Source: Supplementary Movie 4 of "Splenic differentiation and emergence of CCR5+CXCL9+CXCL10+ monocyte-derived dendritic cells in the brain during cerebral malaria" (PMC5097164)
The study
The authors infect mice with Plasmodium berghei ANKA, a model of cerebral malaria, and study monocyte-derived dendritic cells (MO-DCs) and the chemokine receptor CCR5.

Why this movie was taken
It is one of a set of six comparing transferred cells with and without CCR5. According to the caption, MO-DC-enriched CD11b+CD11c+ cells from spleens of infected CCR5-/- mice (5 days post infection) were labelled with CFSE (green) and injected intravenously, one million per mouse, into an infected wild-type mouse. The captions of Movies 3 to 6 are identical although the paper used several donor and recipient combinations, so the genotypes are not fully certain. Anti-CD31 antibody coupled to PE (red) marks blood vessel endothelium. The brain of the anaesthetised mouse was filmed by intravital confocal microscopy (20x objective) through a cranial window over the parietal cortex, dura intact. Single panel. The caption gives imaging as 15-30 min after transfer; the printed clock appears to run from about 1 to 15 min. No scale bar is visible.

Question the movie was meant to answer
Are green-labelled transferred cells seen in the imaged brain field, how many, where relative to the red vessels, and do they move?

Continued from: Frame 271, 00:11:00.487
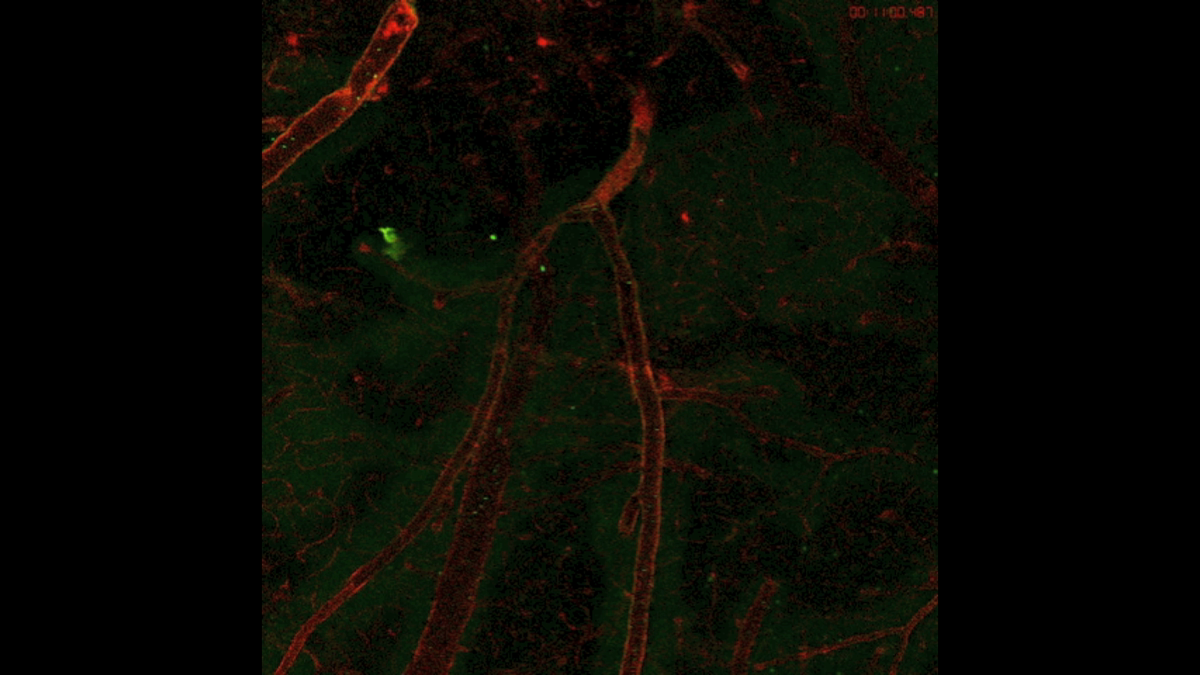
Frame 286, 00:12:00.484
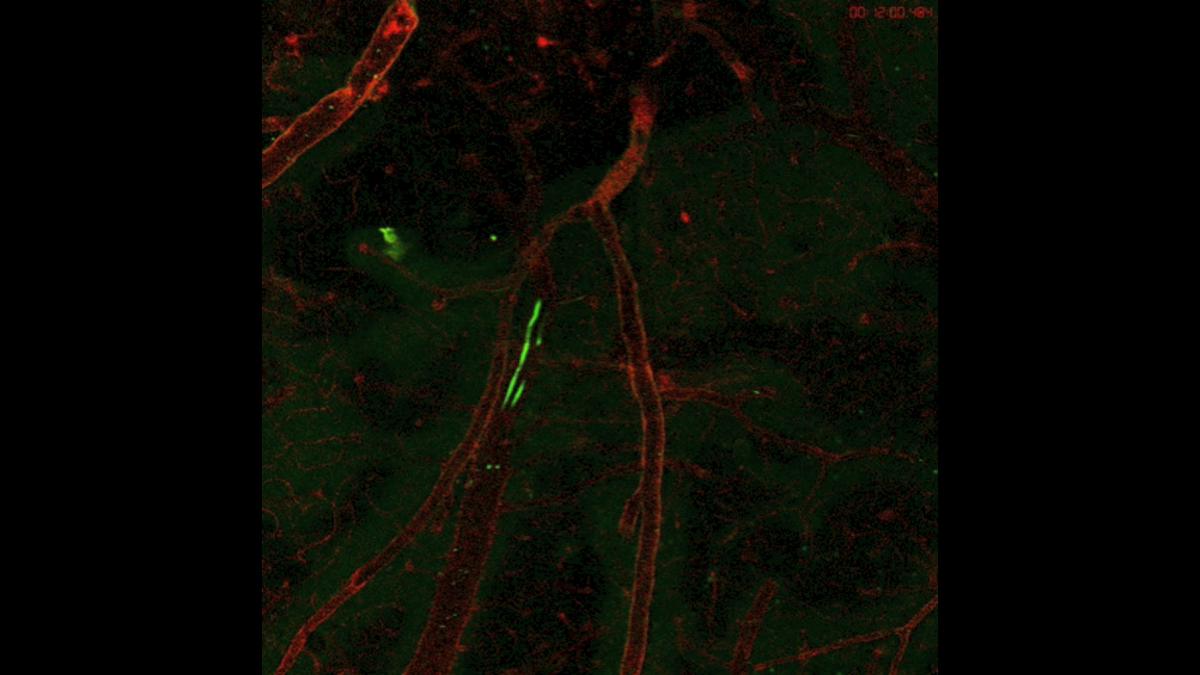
The wide vessel is now carrying its largest visible burst of transferred material, probably several cells moving together or a small aggregate. A bright CFSE streak, absent a minute ago, follows its upper lumen toward the margin beside the narrower branch. It is well over ten body lengths long, with a shorter parallel streak near its lower end and a small one by the opposite wall. As at 6 min, cells keeping pace with the advancing scan would be drawn out this way, by slow near-wall flow or rolling. The two main streaks stop at nearly the same level, perhaps because local flow changed during the scan. A string of adherent cells remains possible until the next time point. Thin, faint streaks also mark the fine side vessel of the left branch and a fine vessel on the other side, so small vessels are probably carrying material too.

The speck at the wide vessel's upper end has gone; it could have entered this stream, but the gap prevents linking them. Two dots lower in the lumen probably mark faster cells. The round body has held for eleven minutes but has lost roughly a quarter of its signal since 9 min, while the hazy body has brightened, as a focus shift could do. No extravasation is visible.

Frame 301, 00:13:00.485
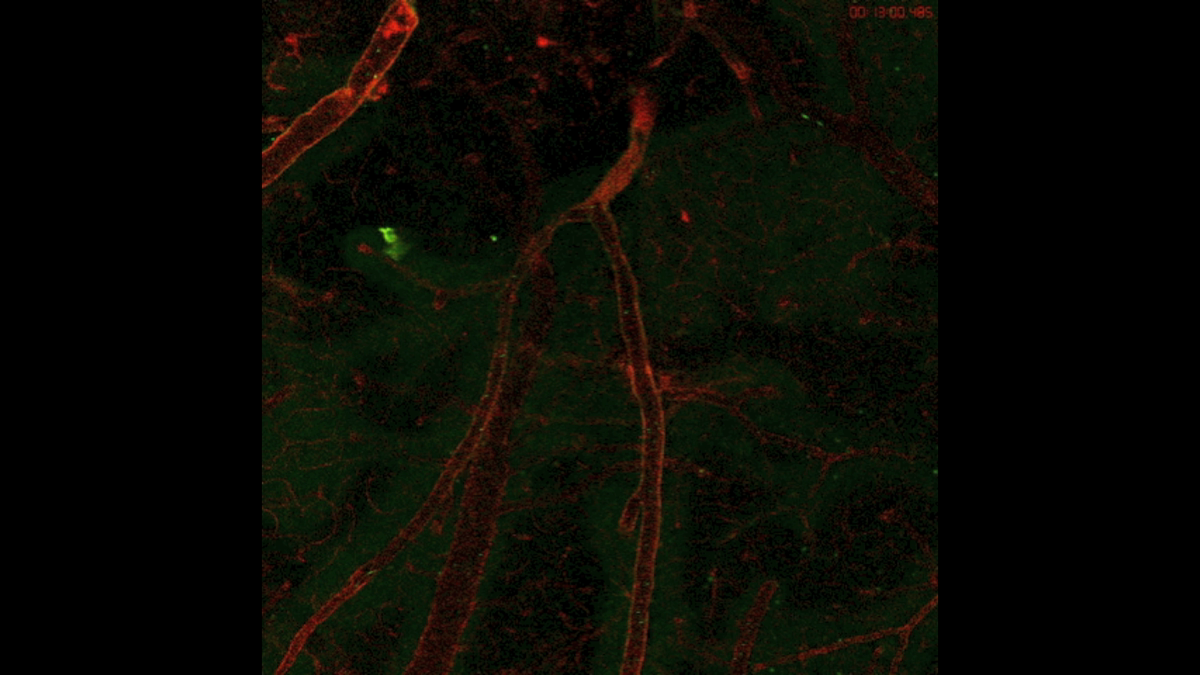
The burst of transferred material did not settle: the wide vessel has cleared both long CFSE streaks and the small one by the opposite wall within a minute, leaving no bright body on that stretch of wall. That argues against a string of firmly adherent cells and favours cells or a small aggregate carried along by slow flow or rolling. As at 6 min, even a large delivery left no visible residue, although adhesion shorter than the sampling interval would be missed.

The narrower branch and the right branch now carry only tiny, faint specks, some of which may be fragments or noise. Two short dashes lie at the faint vessel beyond the fork, probably cells in transit. A slight focus change has sharpened the fork's walls, so dim cells at another depth could be missed.

The round body has held for twelve minutes but is fading, with about two fifths of its signal lost since 9 min. The hazy body and the tissue signal around it are brighter over the same time, so the two probably lie at different depths and the plane is drifting; breakdown of the round body is the alternative. Crawling and extravasation remain unseen.

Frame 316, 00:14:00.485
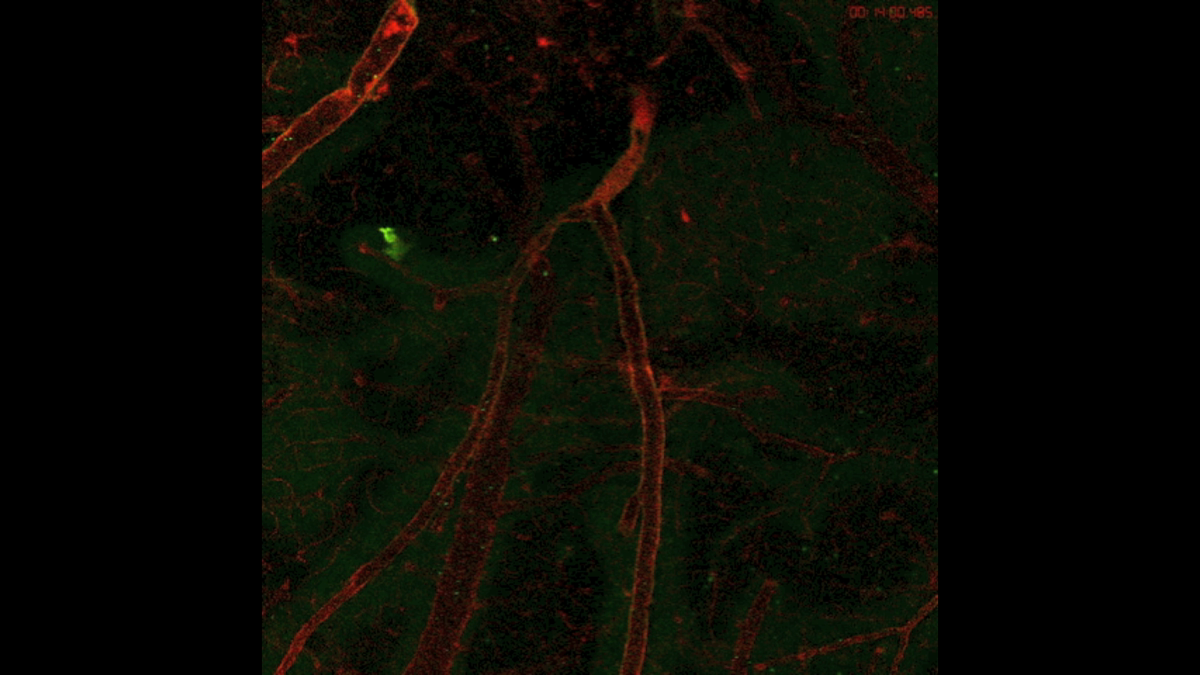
The endothelium still holds almost none of the transferred material: the two short dashes at the faint vessel beyond the fork have cleared within the minute, as expected of cells in transit. A compact CFSE-positive speck now lies at the upper end of the wide vessel, just past where the left branch crosses it. A similar speck lay there at 11 min and was gone by 12 min, and a fainter one lay there at 4 min. Two faint side vessels converge at this point, so passing cells may be funnelled through or slowed there, though three sightings are weak evidence. Only tiny specks lie in the wide lumen, and a few in the strongly CD31-labelled vessel, probably fast cells, fragments or noise.

The round body is still present after thirteen minutes but is smaller, with less than half of its 9 min signal. Its centre has edged by about half its own width as it faded, too little to call crawling. The hazy body is brighter, which argues against a general loss of signal. Fine vessels have also changed in visibility, so a slight focus shift is the likeliest cause; detachment or cell breakdown cannot be inferred yet. Extravasation remains unseen.

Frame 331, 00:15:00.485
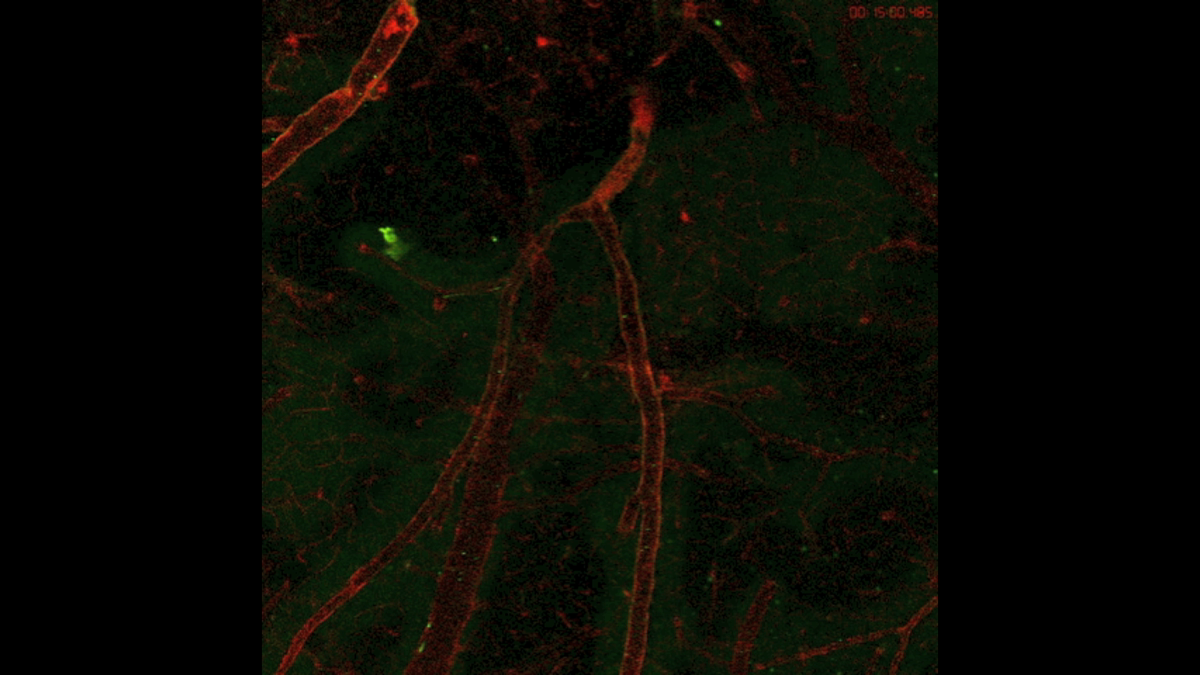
The vessels are still delivering transferred material without visibly retaining it. A thin CFSE-positive streak now follows the fine side vessel where it joins the left branch of the fork. It is probably a cell or fragment drawn out by flow during the scan, which suggests that this small vessel is perfused. Two short streaks lie on the wide vessel's lower margin, along the same line as the long one at 6 min. That points to a repeated near-wall route, though adherent cells cannot be excluded. A compact bright body, about as large as the round body was early on, has appeared beside fine vessels beyond the fork's trunk; without a later time point, it could be a newly lodged cell or one in transit. The speck at the wide vessel's upper end has gone.

The round body is still present after fourteen minutes but remains small and dim. It has shifted by well under its own early width in all, mostly as it faded, so this is not clear crawling; a focus shift or partial loss of the cell would also do it. The hazy body has become brighter. Extravasation is not seen. Lasting retention here stayed rare, but without a matched CCR5-sufficient transfer this movie cannot assign that to CCR5.

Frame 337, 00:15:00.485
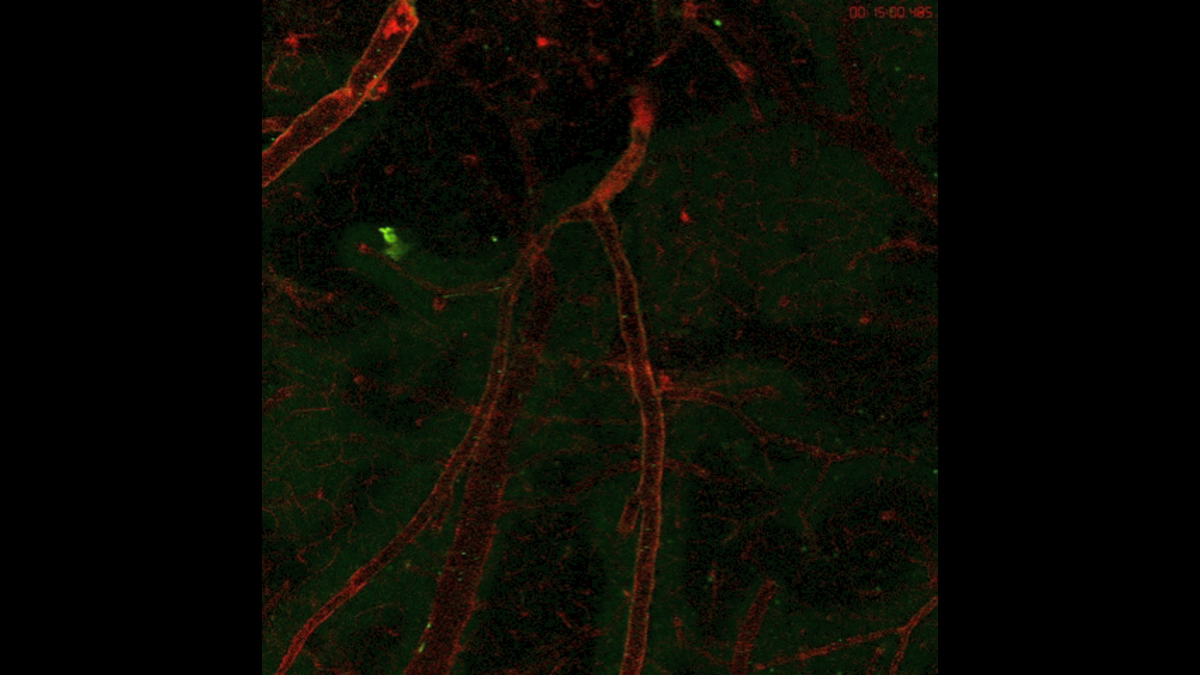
No new biology can be read here: the printed clock still stands at 15 min and every labelled signal is identical, down to the finest specks, so this is the last recorded time point held on screen. The unchanged streak in the fine side vessel, the short streaks at the wide vessel's lower margin and the compact body beyond the fork's trunk therefore do not show that cells have now arrested there. Whether the endothelium held or released them is unknown.

The evidence still ends with one compact, cell-sized body kept nearly in place for fourteen minutes and fading over the last few, while most other CFSE-positive material came and went between one-minute samples. That fits frequent passage with rare lasting retention, and neither clear crawling nor extravasation was seen. These samples measure neither how many intact cells arrived nor brief adhesion, so they cannot tell whether delivery or holding limits retention.

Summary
In this infected mouse's cortical surface, CD31-labelled endothelium lines a forking vessel, probably an arteriole, and a wide, weakly labelled vessel that it crosses. The wide vessel collects several faint side vessels and is probably a venule. Blood carries the transferred cells through them, and retention would require lodging or adhesion strong enough to resist flow. CFSE-positive streaks and specks appeared throughout, but most were gone by the next one-minute sample. Long streaks followed the wide vessel at 6 and 12 min and had cleared by 7 and 13 min, probably cells moving slowly near the wall and drawn out by the scan. A cell-like body seen only at 10 min lay inside a faint side vessel that joins the wide one.

One compact, round body stayed almost in place from 1 to 15 min. It faded from about 10-12 min to roughly two fifths of its 9 min signal, shifting by less than its own width. It may be a lodged, arrested or dying cell. A larger hazy body was equally fixed but brightened, and may be autofluorescent or engulfed material. The vascular layout stayed stable, with a slow focus drift and no clear crawling or extravasation. New signals at 15 min have no follow-up.

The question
Partly answered. CFSE-positive material is present, usually as a few bright objects per time point plus faint specks that may be fragments or noise, so exact cell counts are unreliable. One compact cell-sized body persists (1-15 min) between large vessels, its relation to a capillary unresolved; the hazy body is doubtful. Some tiny specks also persist, mainly at or in the strongly labelled vessel, and one on its wall that appeared at 10 min was still there at 11 min, with dimmer signal near it afterwards. Most other bright objects lie within or along vessels and move on or disappear, best seen at 6-7, 10-11 and 12-13 min. Sparse sampling cannot measure speed or brief adhesion: rolling monocytes in this infection cover about 5-30 µm per second (PMC4102563).

The opening title gives the transfer as CCR5-deficient cells into an infected wild-type mouse, but no CCR5 effect can be read. The two wild-type transfers in the set show far more labelled spots than this field, yet so does one CCR5-deficient transfer (Movie 3), and many of those spots are fixed. Movie 5 repeats this same recording, so it is not a second animal.

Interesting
First, material reappeared on the same tracks: along the narrower branch's wall at 1 and 3 min, at the wide vessel's lower margin at 6 and 15 min, and at its upper end at 4, 11 and 14 min. This could mark favoured near-wall routes or fine parallel vessels, or fixed sources coming in and out of focus. Confidence is low to moderate; fast line scans with a plasma tracer would separate these.

Second, the hazy body brightened by about 80% while the round body faded, and tissue signal spread around the hazy body from 11 min. The two probably lie at different depths in a drifting plane. The hazy body could be a meningeal or perivascular macrophage, and the round one a dying cell. Confidence is moderate for drift and low for identity. Imaging before transfer, spectral separation, macrophage labelling and a viability dye in z-stacks would test this.

Third, CD31 labelling is uneven: one vessel is strongly outlined, the wide vessel weakly, and a few compact CD31-PE-bright bodies lie apart from resolved walls. The unevenness could reflect depth, antibody access or vessel type; the bodies could be vessels cut end-on, or CD31-bearing leukocytes or platelets. I am confident of the pattern but not its cause. Z-stacks with arterial, venous, platelet and leukocyte markers would help.

